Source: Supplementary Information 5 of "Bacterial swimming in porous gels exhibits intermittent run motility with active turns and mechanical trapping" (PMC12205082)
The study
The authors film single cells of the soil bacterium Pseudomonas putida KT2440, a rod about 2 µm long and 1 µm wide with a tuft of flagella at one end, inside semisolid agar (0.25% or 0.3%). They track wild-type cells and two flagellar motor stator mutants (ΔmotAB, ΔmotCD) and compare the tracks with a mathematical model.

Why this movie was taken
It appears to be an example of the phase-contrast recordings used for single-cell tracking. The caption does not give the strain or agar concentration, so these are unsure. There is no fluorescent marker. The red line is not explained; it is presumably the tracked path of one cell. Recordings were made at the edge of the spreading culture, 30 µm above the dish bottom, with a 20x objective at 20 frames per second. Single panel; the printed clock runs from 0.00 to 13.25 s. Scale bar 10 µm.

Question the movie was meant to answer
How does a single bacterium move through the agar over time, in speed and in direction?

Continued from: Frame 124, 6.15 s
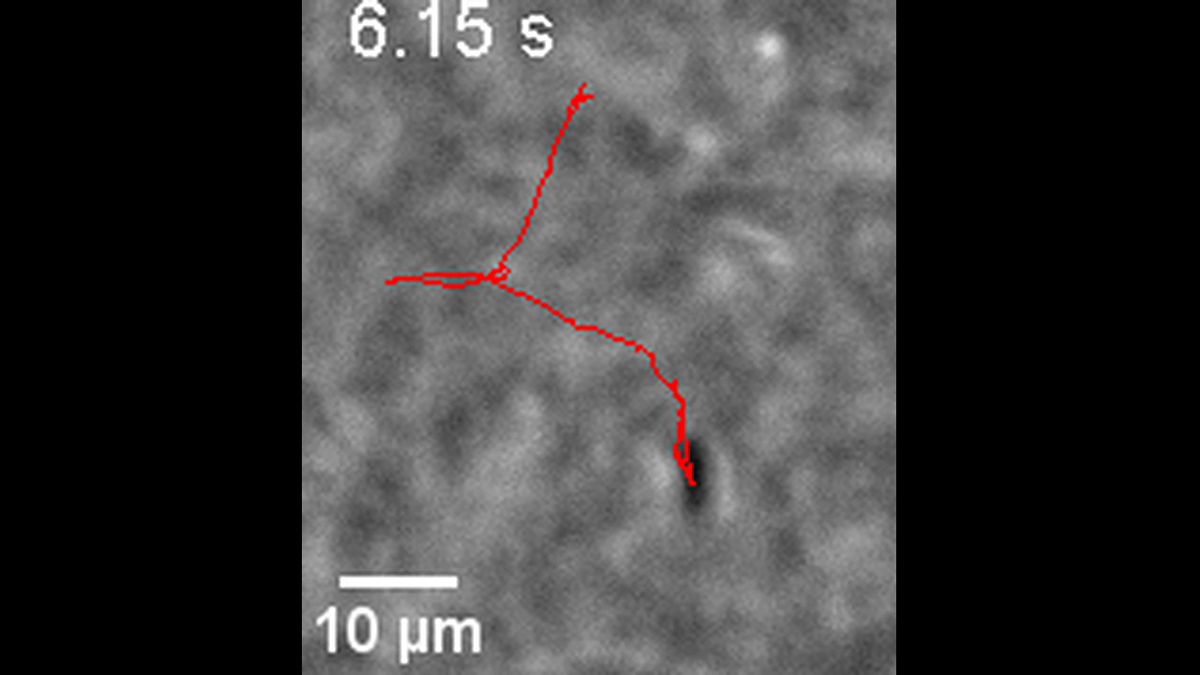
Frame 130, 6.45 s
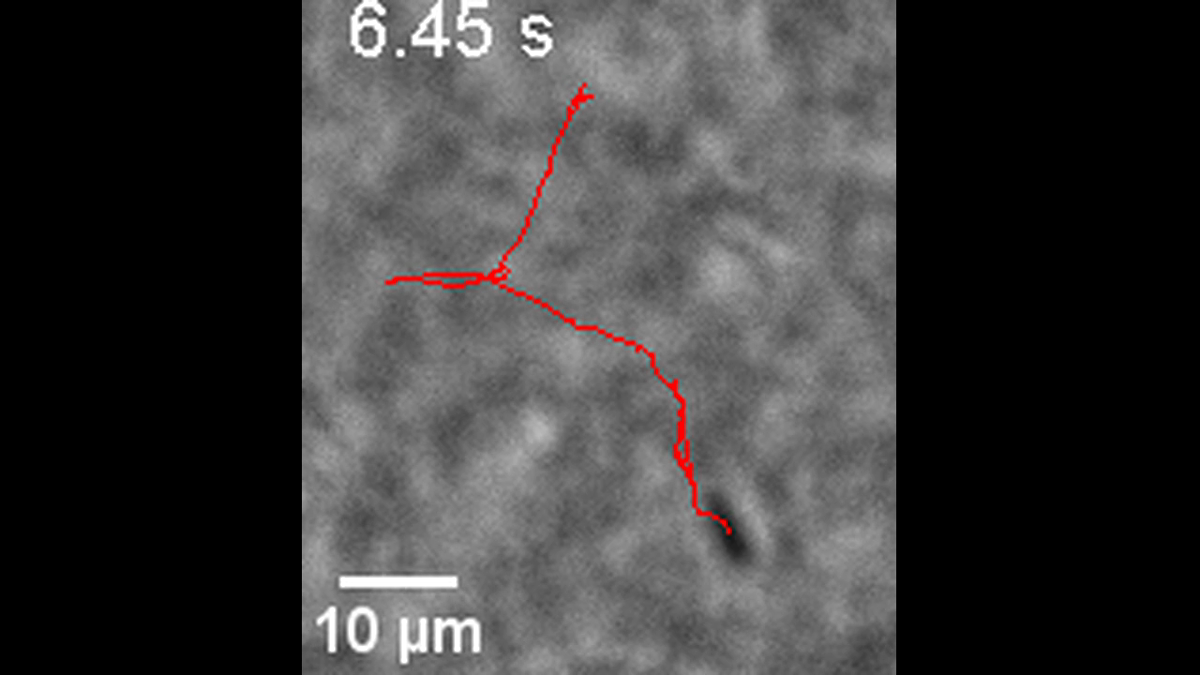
The tracked cell gets past its blockage on the second attempt, advancing about 5 µm beyond the earlier turning point with the same pole leading. The double reversal therefore gave it another try at the same passage, and a slightly different depth or angle of entry may have made the difference.

It first continues nearly straight at 20 to 35 µm/s. Between 6.25 and 6.30 s its front swings sideways by about 2 µm while its rear stays near the old path, turning the body roughly 30°. Deflection of the front by an obstacle under continued thrust fits this best. It then goes on unevenly, at about 12 to 25 µm/s, while the body rocks by some 20° to and fro. Gel contacts could cause the rocking, as could body wobble driven by the rotating flagella, which 20 frames per second cannot resolve.

The neighbour, still well out of focus, hardly moves after its last run and only tilts, so it too is probably caught again.

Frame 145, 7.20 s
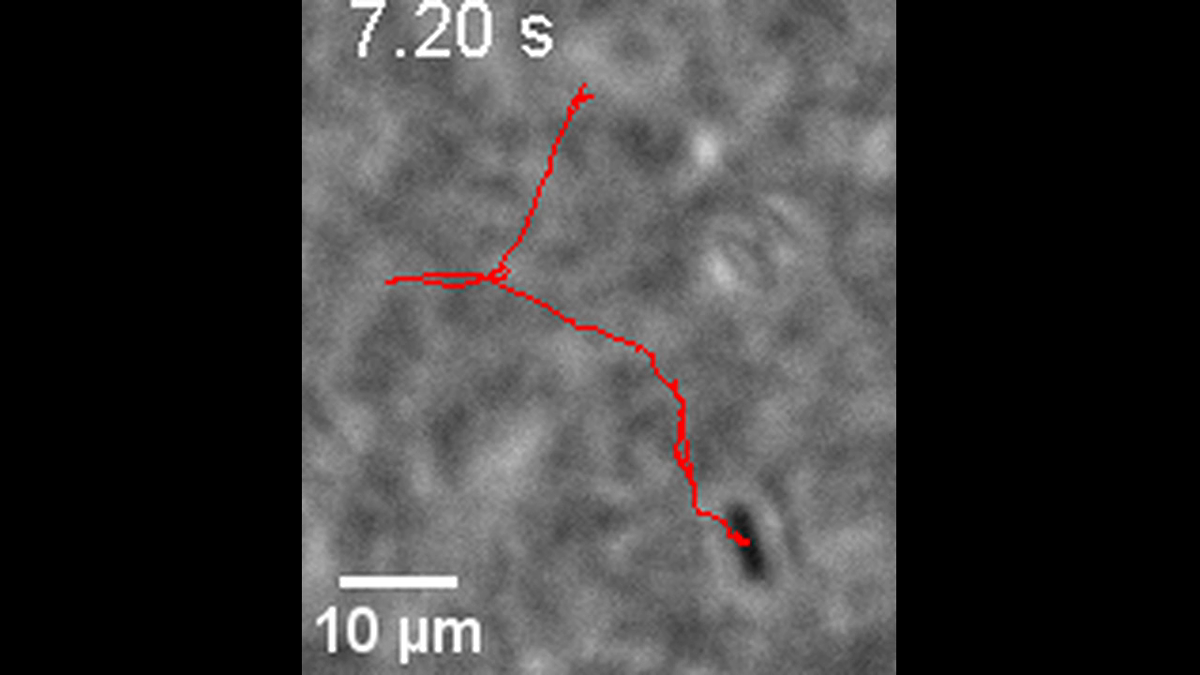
The tracked cell is caught again, yet its motors are probably still working. It gains only about 1.5 µm by 6.60 s, then its centre stays within roughly 1 µm. The body first swings about 25° one way, reaching its limit near 6.70 s with a brief slip back of less than a micrometre. It then swings 30 to 35° the other way by 7.20 s. During that return swing, from 6.80 s on, the front end moves less than about 1 µm while the rear sweeps about 2 µm. This fits a front pole lodged in a constriction while flagellar force levers the rest of the body around it. Thermal rotation or elastic gel could contribute, and the slip back is too small to tell a motor switch from recoil. The reorientation has not yet opened a way out.

The neighbour stays within about 2 µm, well out of focus, while its stripes keep changing direction. It is probably held at another depth and still active.

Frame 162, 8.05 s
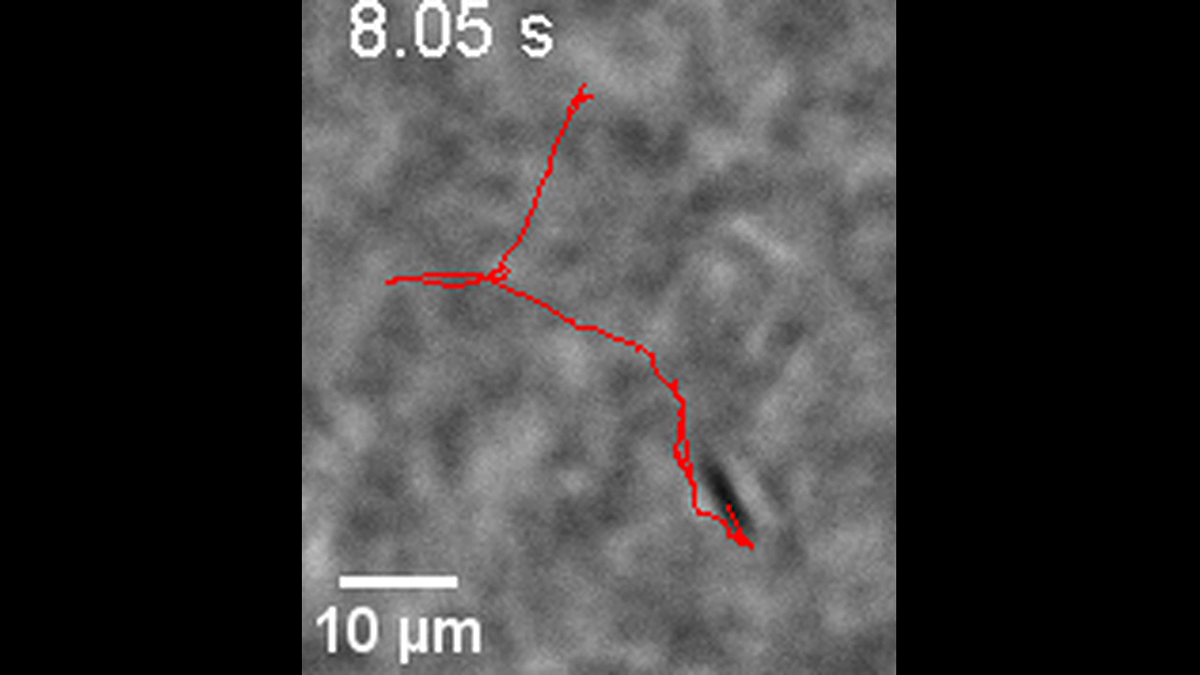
The tracked cell escapes by reversing, after a hold of about 1.3 s in which forward thrust found no way through. Until at least 7.90 s its centre moves less than about 1 µm and its body barely turns, so the levering seen earlier had stalled. By 8.05 s it has backed out about 3.5 µm along its long axis, speeding up to nearly 50 µm/s in the last frame step, with the rear pole now leading. That acceleration over such a distance makes a switch in motor rotation likelier than gel recoil alone.

The cell does not retrace its entry path: it leaves on a line up to about 2 µm to one side. The rear had swung round while the front was held, and probably set this exit direction. The body turns only about a further 10° and looks longer and sharper, so it probably lies flatter in the focal plane.

The neighbour's stripes become rings by 7.30 s, which widen and drift a few micrometres, and by 8.05 s they are faint and sliding away. It is probably moving deeper, out of the focal plane.

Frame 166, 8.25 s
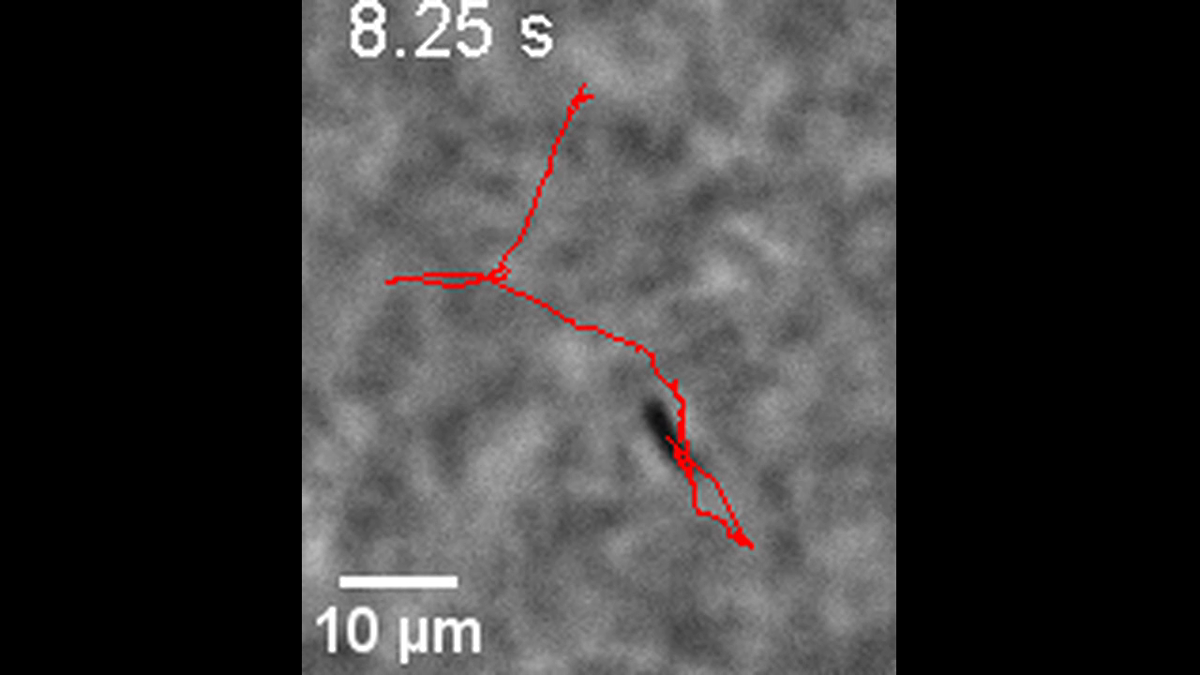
The tracked cell turns its reversal into a sustained run, and the old rear pole still leads. It covers about 8 µm in 0.2 s at a fairly steady 40 µm/s or so, with no pause. Gel recoil would fade over such a distance, so flagellar thrust in the reversed direction now seems nearly certain. The speed matches the average of the earlier long backward run and exceeds most forward runs. In liquid, this species swims roughly half as fast with its flagella wrapped as when pushing or pulling (PMC5711944), so forward motion here may be wrapped; a more open path could also explain the difference, and the cell's brief 60 µm/s forward steps do not look like slow swimming.

The body swings about 15° by 8.15 s as it crosses its entry path, then about 20° back by 8.25 s, probably deflected by gel contacts. Its leading pole now lies 2 to 3 µm beside the old path, short of the corner that caught it in reverse earlier, so it may be entering a new passage.

The neighbour's faint rings slide a few micrometres further and nearly vanish, so it is probably leaving in depth.

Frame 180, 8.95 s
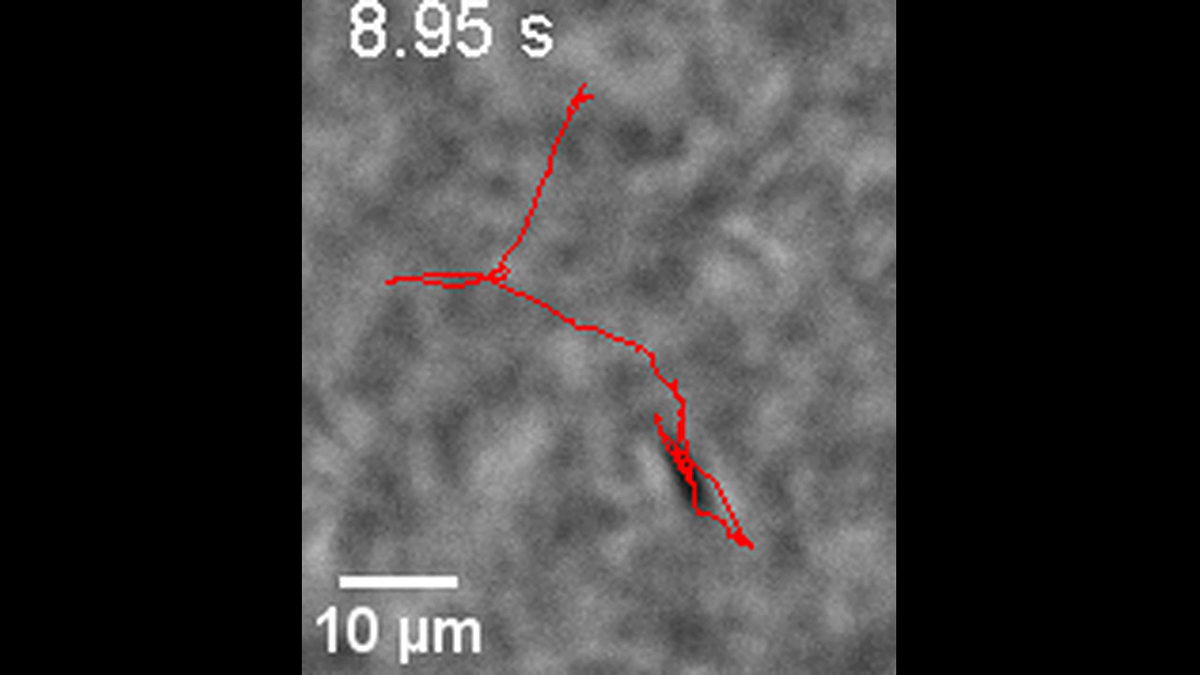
The tracked cell's new route proves a dead end, and it escapes by switching direction again, with the original front pole leading. Its 40 µm/s run ends almost at once: it gains about 1.5 µm by 8.35 s, then its centre stays within about 0.5 µm until 8.85 s while the body rocks roughly 10°. Its leading pole was probably blocked about 2 to 3 µm beside the corner that caught it in reverse before, so this looks like a side pocket rather than the new passage suggested earlier.

By 8.95 s it has shot back 5 to 6 µm along roughly the line it entered by, without turning around. That averages over 50 µm/s, with more than 3 µm in the last frame step, so a switch in motor rotation is very likely; gel recoil may have boosted the start. Such a fast forward burst weakens the idea that forward motion is always slow, wrapped swimming. The cell is now heading down this passage for the third time.

The neighbour is no longer seen after about 8.4 s.

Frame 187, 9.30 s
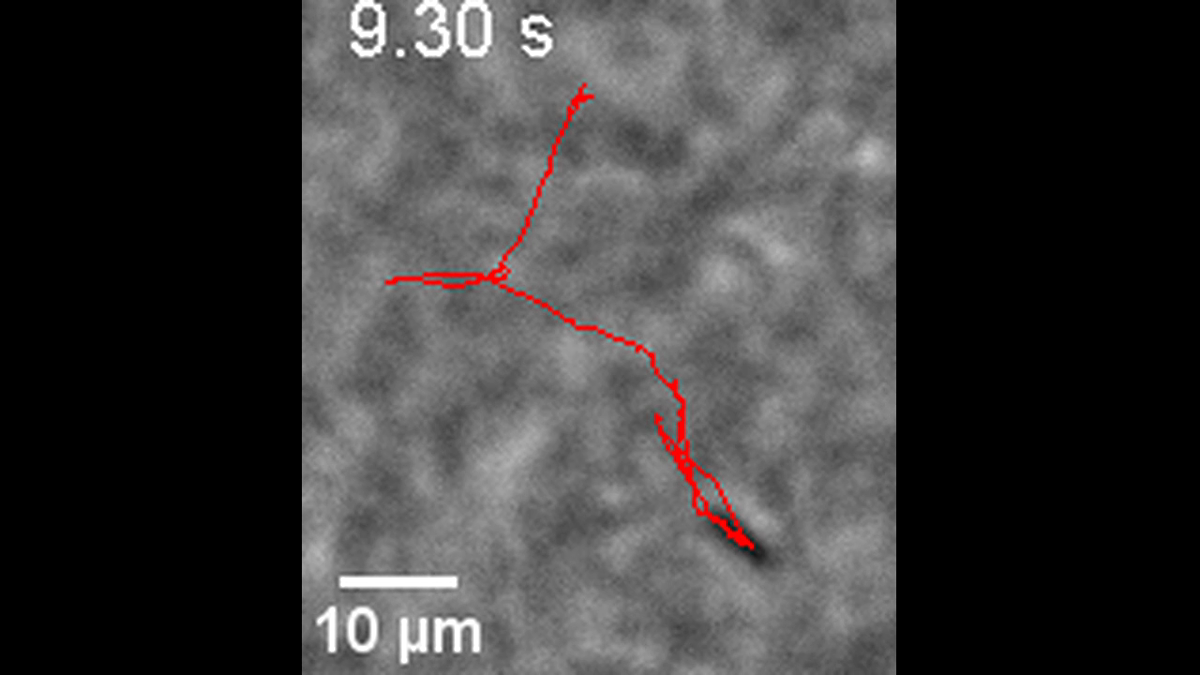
The tracked cell's latest reversal carries it back into a trap it already knew, because the gel channels it along a route it has used before. The original front pole keeps leading, and the cell covers about 5 µm by 9.10 s, roughly 30 to 35 µm/s on average. It passes the site of its first blockage in this passage, slowing slightly but not stopping. Its body turns by about 25° between 8.95 and 9.20 s, in the same sense as on the previous pass and starting within about 2 µm of the place where it was then deflected abruptly. A similar turn in nearly the same place fits fixed gel obstacles steering the rod better than a random change of heading, though this time the turn is gradual.

It then gains nearly 2 µm and stops, its centre within about 1 µm of the earlier hold. A constriction there probably blocks it again, on its second arrival at this far trap.

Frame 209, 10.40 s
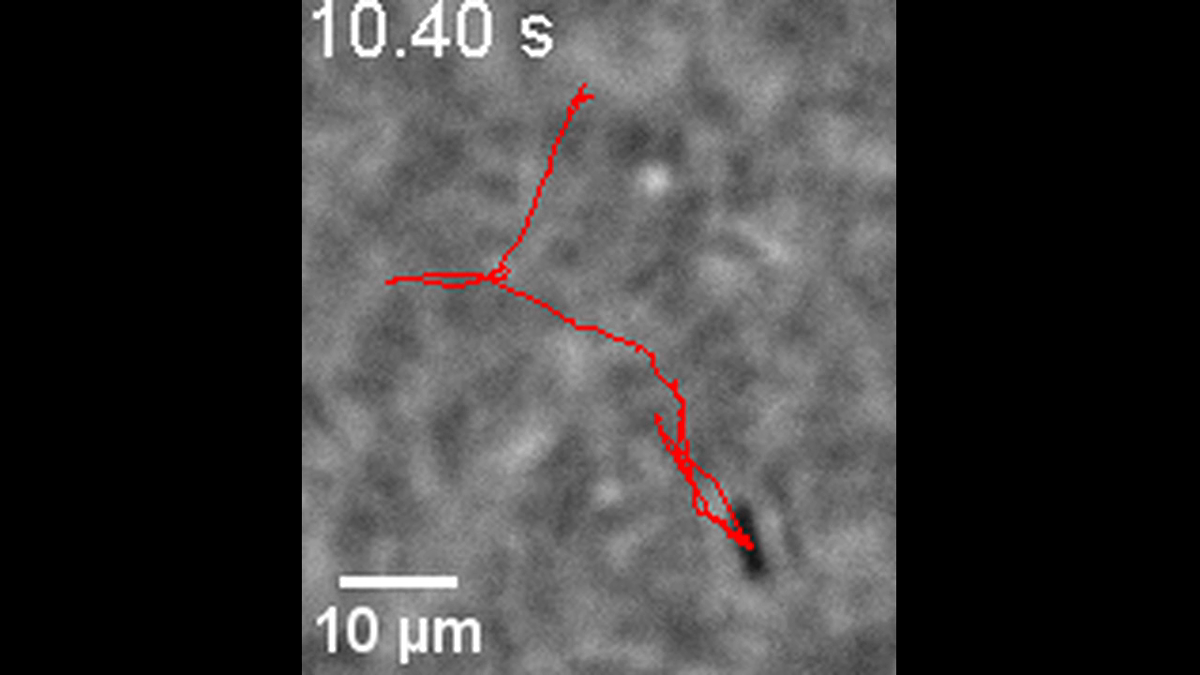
The tracked cell is held in the far trap for the whole 1.1 s, and what changes is its orientation. Its centre stays within about 1 µm and the body barely turns until 9.65 s. By 9.85 s it has pivoted some 30°, then keeps close to that new angle until 10.40 s. The rear sweeps about 2 µm and the front somewhat less, so the rod turns about a point ahead of its middle. As on its first visit, thrust against a lodged front probably levers the body around until another gel contact stops it. Between 9.95 and 10.10 s the rod slips back nearly 1 µm along its axis and regains it by 10.20 s, probably a brief motor switch or gel yielding and pushing back. Neither turning nor slipping has opened a way out.

Meanwhile a defocused cell at another depth swims about 9 µm between 9.95 and 10.30 s, at 20 to 40 µm/s, and stops beside a second one that moves only 2 to 3 µm and tips end-on. Other cells thus find open passages while the tracked cell stays blocked.

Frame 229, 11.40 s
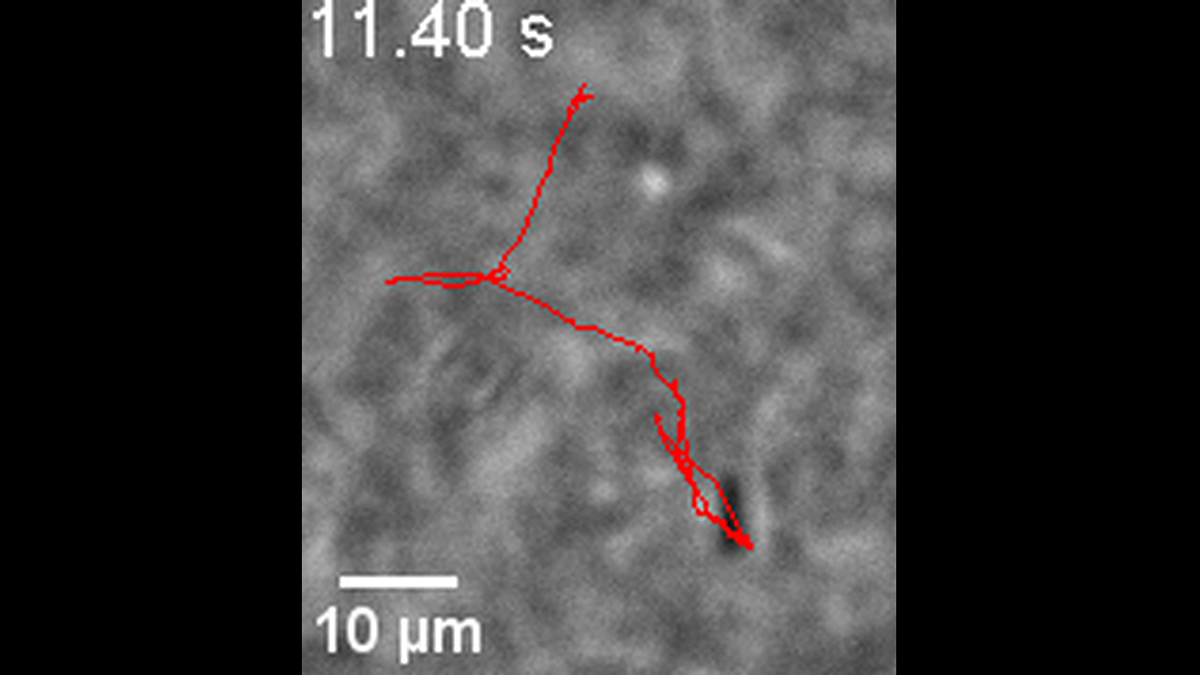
The tracked cell starts to leave the far trap the way it did the first time, by backing out with its old rear pole leading. It stays wedged until at least 11.25 s, its centre and body angle almost unchanged, so this hold of about 2 s is its longest yet. By 11.40 s it has withdrawn 2.5 to 3 µm, averaging at least about 18 µm/s, while its body turns a further 15 to 20° in the same sense as the pivot during the hold. A motor switch is likely, because forward thrust had again found no way through, but over this distance gel recoil could still contribute.

The retreat departs from the entry path and lies within about half a micrometre of the line used in the first escape, although the body now stands at a different angle. On both visits the rear was levered round before the cell withdrew, so the same gel walls probably set the exit.

Faint spots and stripes come and go elsewhere, probably defocused cells at other depths. One of them, striped, arrives near the first junction at about 11.3 s and stays.

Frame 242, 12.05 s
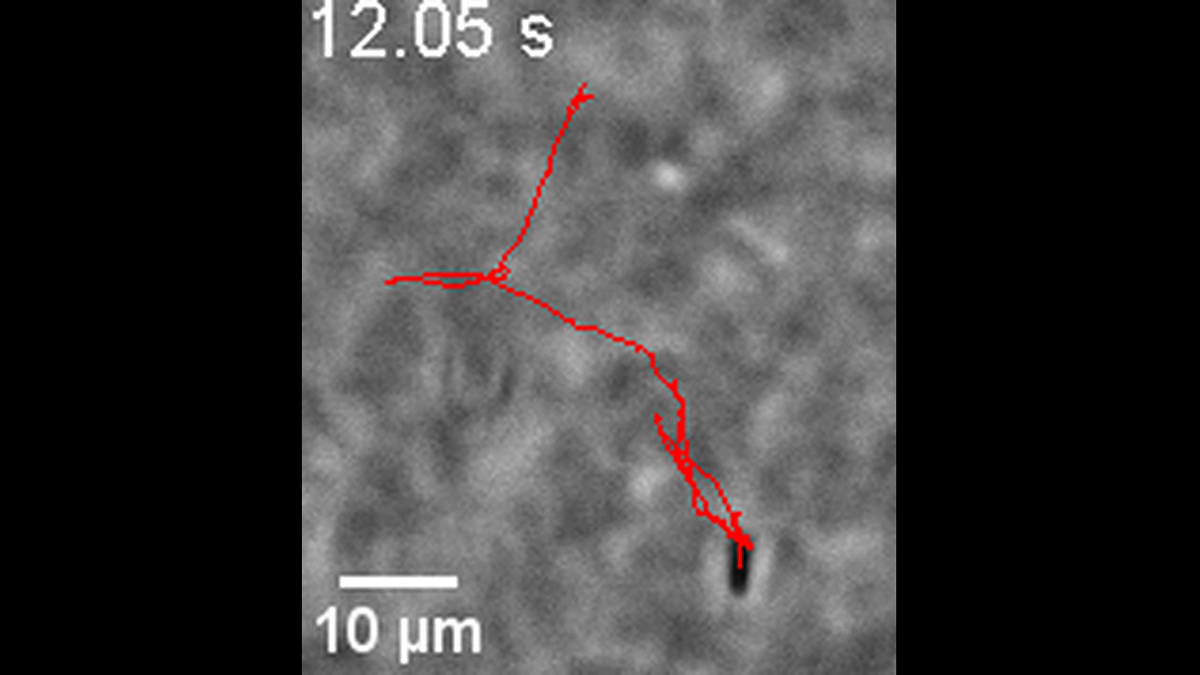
The tracked cell gets past the far trap by backing off a little and driving forward again at a new angle. Its retreat went no further than about 3 µm, short of the full exit it made the first time. Until 11.95 s its centre stays within about 1 µm while its body rocks 10 to 15°, probably held by the gel behind. It then shoots forward about 4.5 µm in 0.1 s, roughly 45 µm/s, with the original front pole leading and without turning around. A motor switch is the likely cause if flagella drove the retreat, though stored gel tension could have helped.

Its centre ends about 2 µm beyond its previous limit. The body points some 40 to 50° away from its angle on entering the trap, so the front probably missed the obstacle and met an opening beside it. The cell is also shorter and sharper, probably from a changed depth or tilt.

The striped, defocused cell below the first junction swings from oblique to upright around 11.70 s without moving away, as expected of a held cell that is still active.

